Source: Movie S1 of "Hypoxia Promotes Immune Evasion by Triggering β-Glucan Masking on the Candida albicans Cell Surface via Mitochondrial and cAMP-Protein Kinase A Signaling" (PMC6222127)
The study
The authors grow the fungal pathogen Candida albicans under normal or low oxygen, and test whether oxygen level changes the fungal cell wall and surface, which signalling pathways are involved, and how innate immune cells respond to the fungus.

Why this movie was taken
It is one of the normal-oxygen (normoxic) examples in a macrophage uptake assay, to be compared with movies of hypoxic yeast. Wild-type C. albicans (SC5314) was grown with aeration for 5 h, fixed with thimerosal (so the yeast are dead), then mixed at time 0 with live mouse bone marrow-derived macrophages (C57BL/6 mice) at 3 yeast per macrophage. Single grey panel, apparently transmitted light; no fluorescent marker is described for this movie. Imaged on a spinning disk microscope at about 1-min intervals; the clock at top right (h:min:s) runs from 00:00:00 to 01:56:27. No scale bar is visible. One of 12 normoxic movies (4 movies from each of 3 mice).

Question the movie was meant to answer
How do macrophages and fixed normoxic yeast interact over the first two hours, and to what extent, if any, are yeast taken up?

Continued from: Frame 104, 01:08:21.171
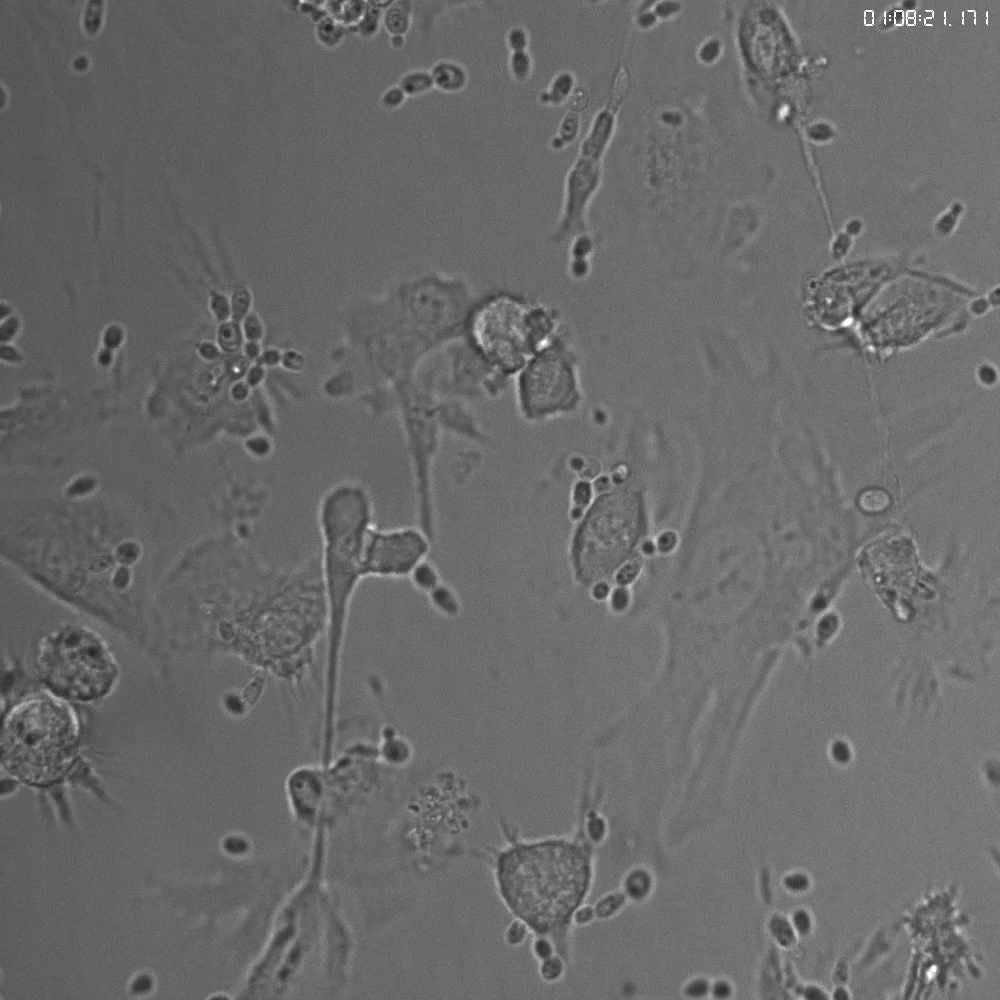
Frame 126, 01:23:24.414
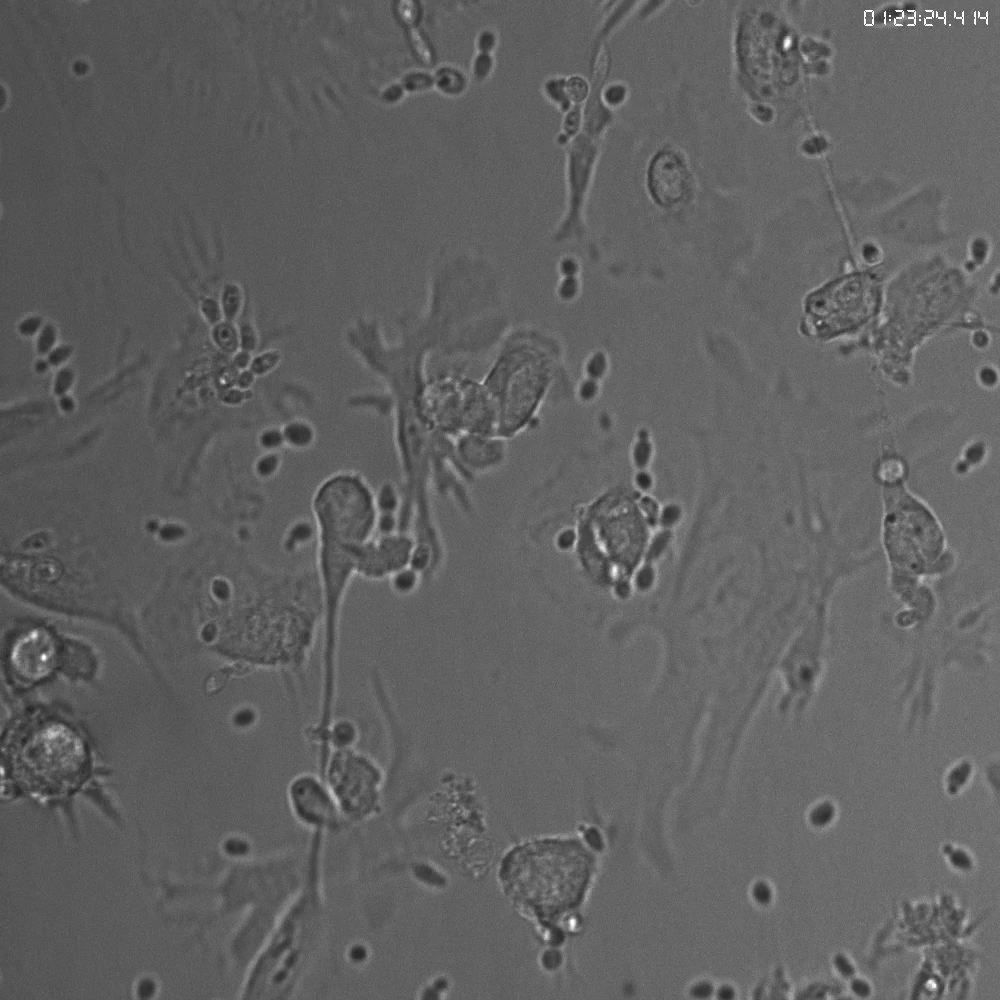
Uptake probably spreads to another cell while several macrophages still only hold yeast. On the left-hand spread cell, the inner yeast of the chain over its lamella have no dark outline by 72–75 min, while the outer ones stay crisp; by 80–83 min most are hard to separate from a ruffling cell body. This could be engulfment in progress, but the ring-like body there could instead be a nucleus or a yeast seen end-on. At upper right, one macrophage stays compact around sharply bordered bodies while its neighbour flattens and spreads.

In the close-up, the granular cell keeps the yeast pair at its left margin, plainly outside. On the slender neighbour, the bright body that had been at the lobe's base brightens at 74–75 min and is gone from there by 76 min. It is yeast-sized and follows from the yeast bound at the cell's margin, so it is probably that yeast tumbling on the surface, not a fluid-filled macropinosome. Yeast still sit at the lobe's tip.

The central cell shortens abruptly and ruffles at about 72–76 min but still wears yeast outside. The triangular cell's side chain swings round to its flank and lower margin at 82–83 min, so it is retained. The crowned cell keeps its rosette. At far right, a macrophage elongates to meet a round body on its strand, of uncertain identity.

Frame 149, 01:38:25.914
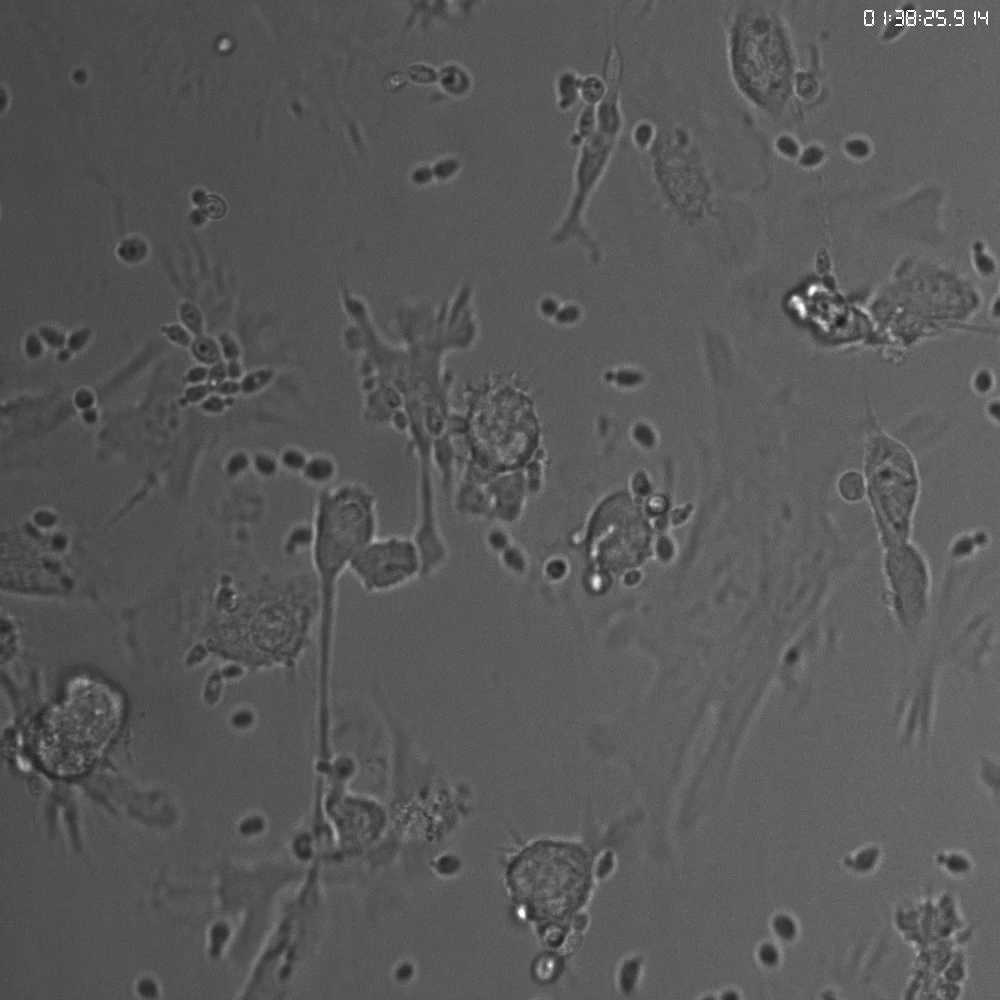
The elongated macrophage next to the slender cell takes in a yeast pair whose path can be followed. The pair leaves the tip of the slender neighbour's lobe with this cell's processes at about 84–88 min. Its inner yeast loses its bright rim first, then the outer one at about 91 min, and both lie inside the cell body by 94–95 min. This end-to-end entry fits a phagocytic cup advancing along a chain, although closure cannot be seen. The left-hand spread cell flattens over the same period and by 86 min shows several dark, rimless yeast-like bodies within its lamella, making uptake likely there too.

The slender neighbour's lobe also develops a dark inclusion, but a dark slit there preceded the loss of the tip yeast, which went to the elongated cell; it is more likely a membrane fold or vacuole and later becomes indistinct.

Many yeast remain bound outside. In the close-up, a pair joins the granular cell's margin by 88 min, the crowned cell flattens while each yeast of its rosette stays sharply outlined, and the central cell still carries yeast at 98 min. At right, the strand joining two macrophages thins to a fine thread, and the round body slides to the lower cell's flank, perhaps a membrane bleb or vesicle. The upper-right macrophage becomes compact and brightly refractile, through contraction or possibly early injury, which hides its contents.

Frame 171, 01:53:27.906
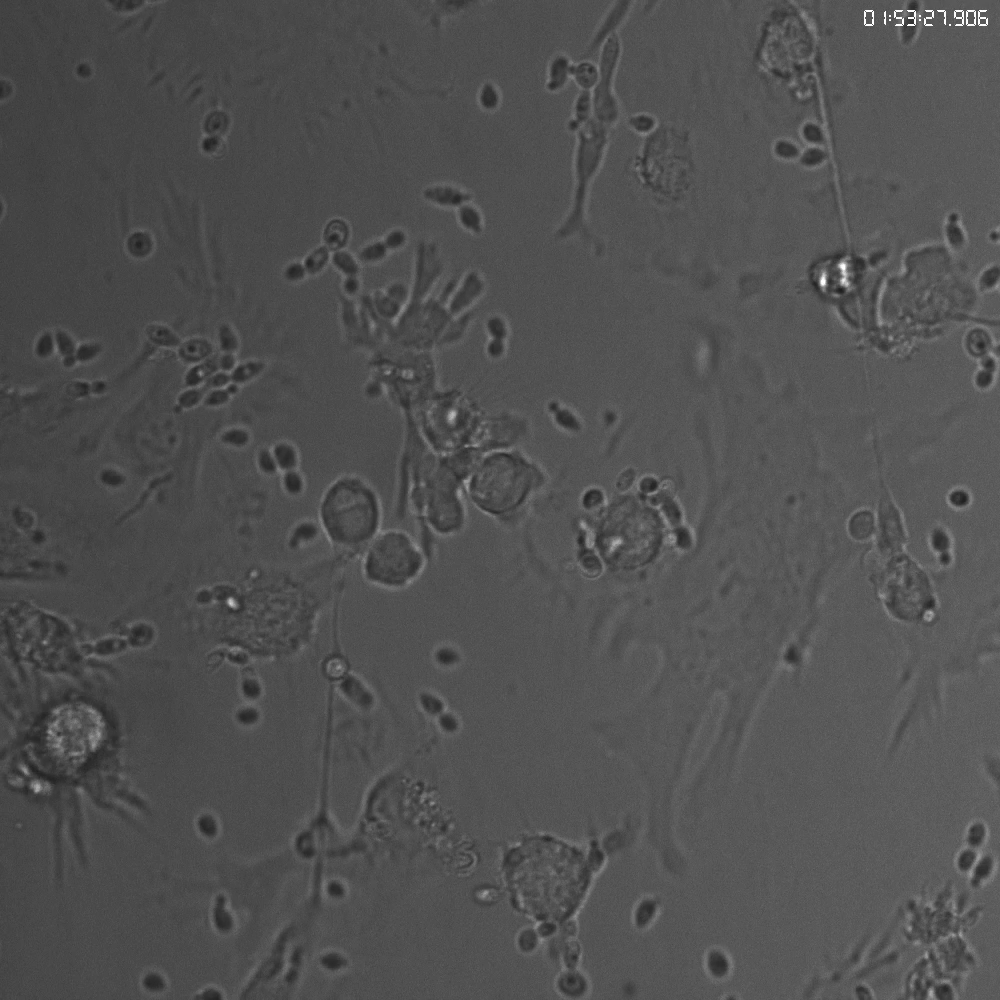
The macrophages stay motile and contractile, and they can lose yeast as well as hold them. The chain trapped beside the lower-left cell since the first minutes is pulled away from it: from about 104 min its outer, round yeast moves up the slender neighbour's tail, the lower-left cell's lobe stretches after it into a narrow arm, and an elongated yeast that had been blurred within that arm comes free by about 112 min. Entry of this chain was therefore incomplete, or it had only been overlapped. The pull could come from membrane tension in the tail or from yeast sticking to it.

In the close-up, a yeast chain touches the top of the slender neighbour by 101 min, stays near it until about 108 min, then lies free, another reversible contact. After 110 min that cell rounds up and its tail thins to a slack thread, probably through contraction and loss of adhesion. Its lobe rounds separately; division or a second adjoining cell is possible.

The left-hand rounded macrophage extends a lamella and retracts it by 105 min, while its neighbour gains a yeast chain. The spiny cell loses its fringe as rounded bodies crowd its elongated neighbour, obscuring their contents. The crowned, central and triangular cells still carry yeast outside at 113 min.

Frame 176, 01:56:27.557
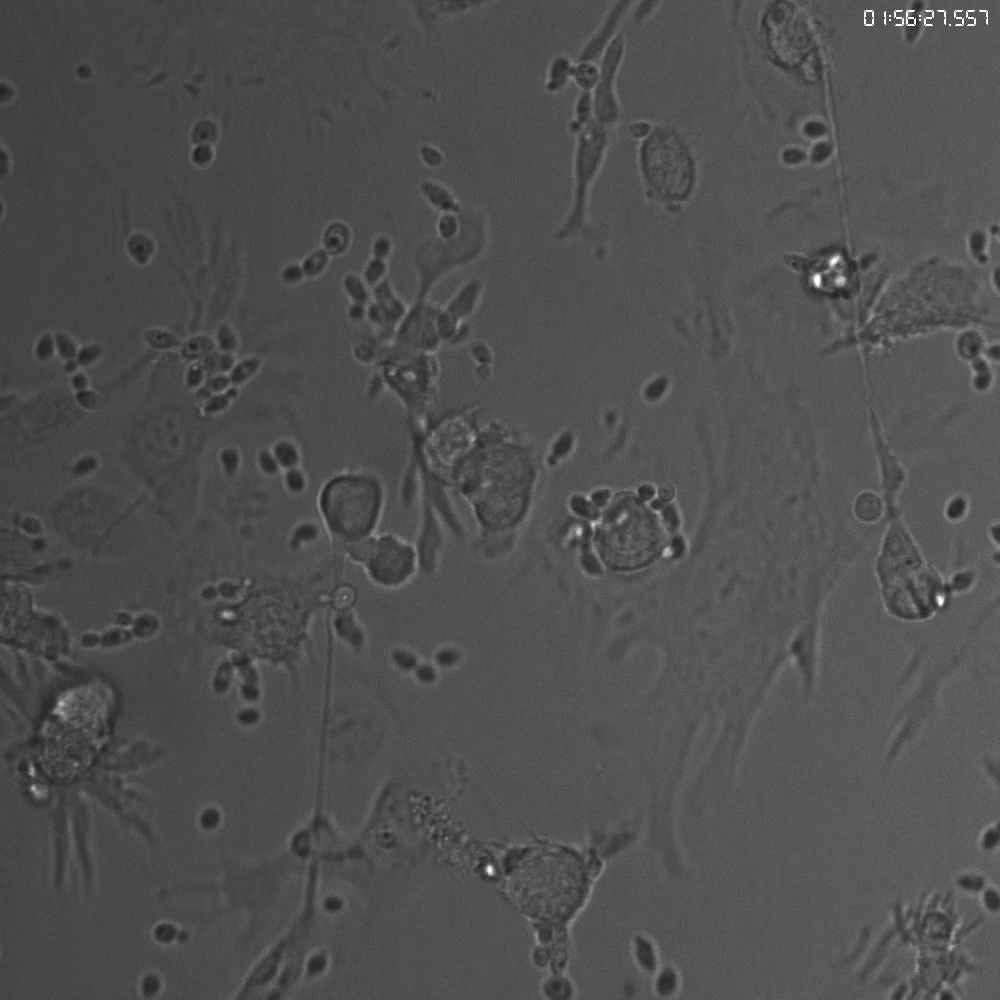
The macrophages end the two-hour assay still moving and recruiting yeast, with no new engulfment completed in these last three minutes. In the close-up, the yeast chain freed from the lower-left cell, a round yeast seen as a ring with an elongated one beside it, travels steadily up the slack thread at about one yeast length per minute and arrives between the granular cell and the rounded pair. It moves faster than before the thread thinned, which fits thread retraction or membrane flow carrying attached cargo, though the granular cell may also be tugging it. The slender neighbour's two rounded bodies are now joined by a broader neck, which favours neither division nor an adjoining cell.

The elongated neighbour spreads a thin lamella under a yeast pair, probably by actin polymerisation, while the triangular cell still holds yeast against its margins.

The central cell is ringed by sharply outlined yeast, and the crowned and granular cells also keep theirs outside. Across the movie, then, many yeast stay bound at the surface, some reversibly, while several macrophages probably engulfed yeast within minutes of contact; hidden phagosomes cannot be excluded.

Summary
Macrophages must do all the capturing here, because the fixed yeast cannot move or grow. In other work, receptors such as Dectin-1 bind wall sugars and actin then drives engulfment. At time 0 the macrophages are spread or elongated, with few yeast nearby. More yeast settle, and uptake probably begins early: the lower-left spread cell draws in a chain at 9–17 min, a far-right cell takes in another by 25 min, and an upper-right cell covers a third at 21–29 min. All three then contract with yeast-shaped bodies still inside. The crowned cell gathers a rosette and the lower spindle cell collects yeast along its margin, all outside. All cells become unreadable at 52 min because illumination is lost; they reappear alive at 53 min. Later probable uptake follows in a small ruffled cell (about 63 min), the left-hand spread cell (by 86 min) and the elongated cell (88–95 min). Some yeast contacts are lost, including a chain pulled off the lower-left cell after 104 min. The central cell ends ringed by yeast still outside it, and the upper-right cell becomes refractile, obscuring its contents.

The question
The movie answers the question partly. Macrophages meet and hold normoxic yeast, and the outcome differs between cells. Uptake is likely in at least four: lower left, far right, upper right and elongated, where chains can be followed from outlined and outside to rimless bodies inside the cell's outline, within about 5–12 min. That is near the 4–7 min average reported for engulfment of bound *C. albicans* [PMC3305454]. The central, crowned, granular and triangular cells instead hold yeast outside, often for over an hour. Transmitted light cannot show phagosome closure or separate yeast inside a cell from yeast above or below it, so uptake cannot be counted exactly and may be underestimated. Comparison with hypoxic yeast needs the other movies.

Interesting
1. The central macrophage holds yeast outside for almost two hours while other cells enclose chains within minutes, suggesting that engulfment can stall after binding. Awkward chain geometry, or weak receptor or actin signalling in that cell, are possible causes. Persistent holding is well supported; the cause is a guess. Testing single yeast against chains, with outside-only yeast staining and an actin reporter, would help.

2. Macrophages load unevenly: the crowned and central cells accumulate yeast while others carry few. Receptor levels could differ, or attached chains could catch more yeast. The unevenness is clear, but local settling could contribute. Staining Dectin-1 and mannose receptors, then comparing counts with random settling, would separate these.

3. A yeast chain held by the lower-left cell from the first minutes is pulled off it after 104 min and carried up the slender neighbour's thread, faster once the thread thins. Membrane flow, thread retraction or pulling by the granular cell could move it. The chain's origin and movement are fairly certain; the mechanism is not. Labelled yeast and membrane, faster imaging and acute actin or myosin inhibition would test this.

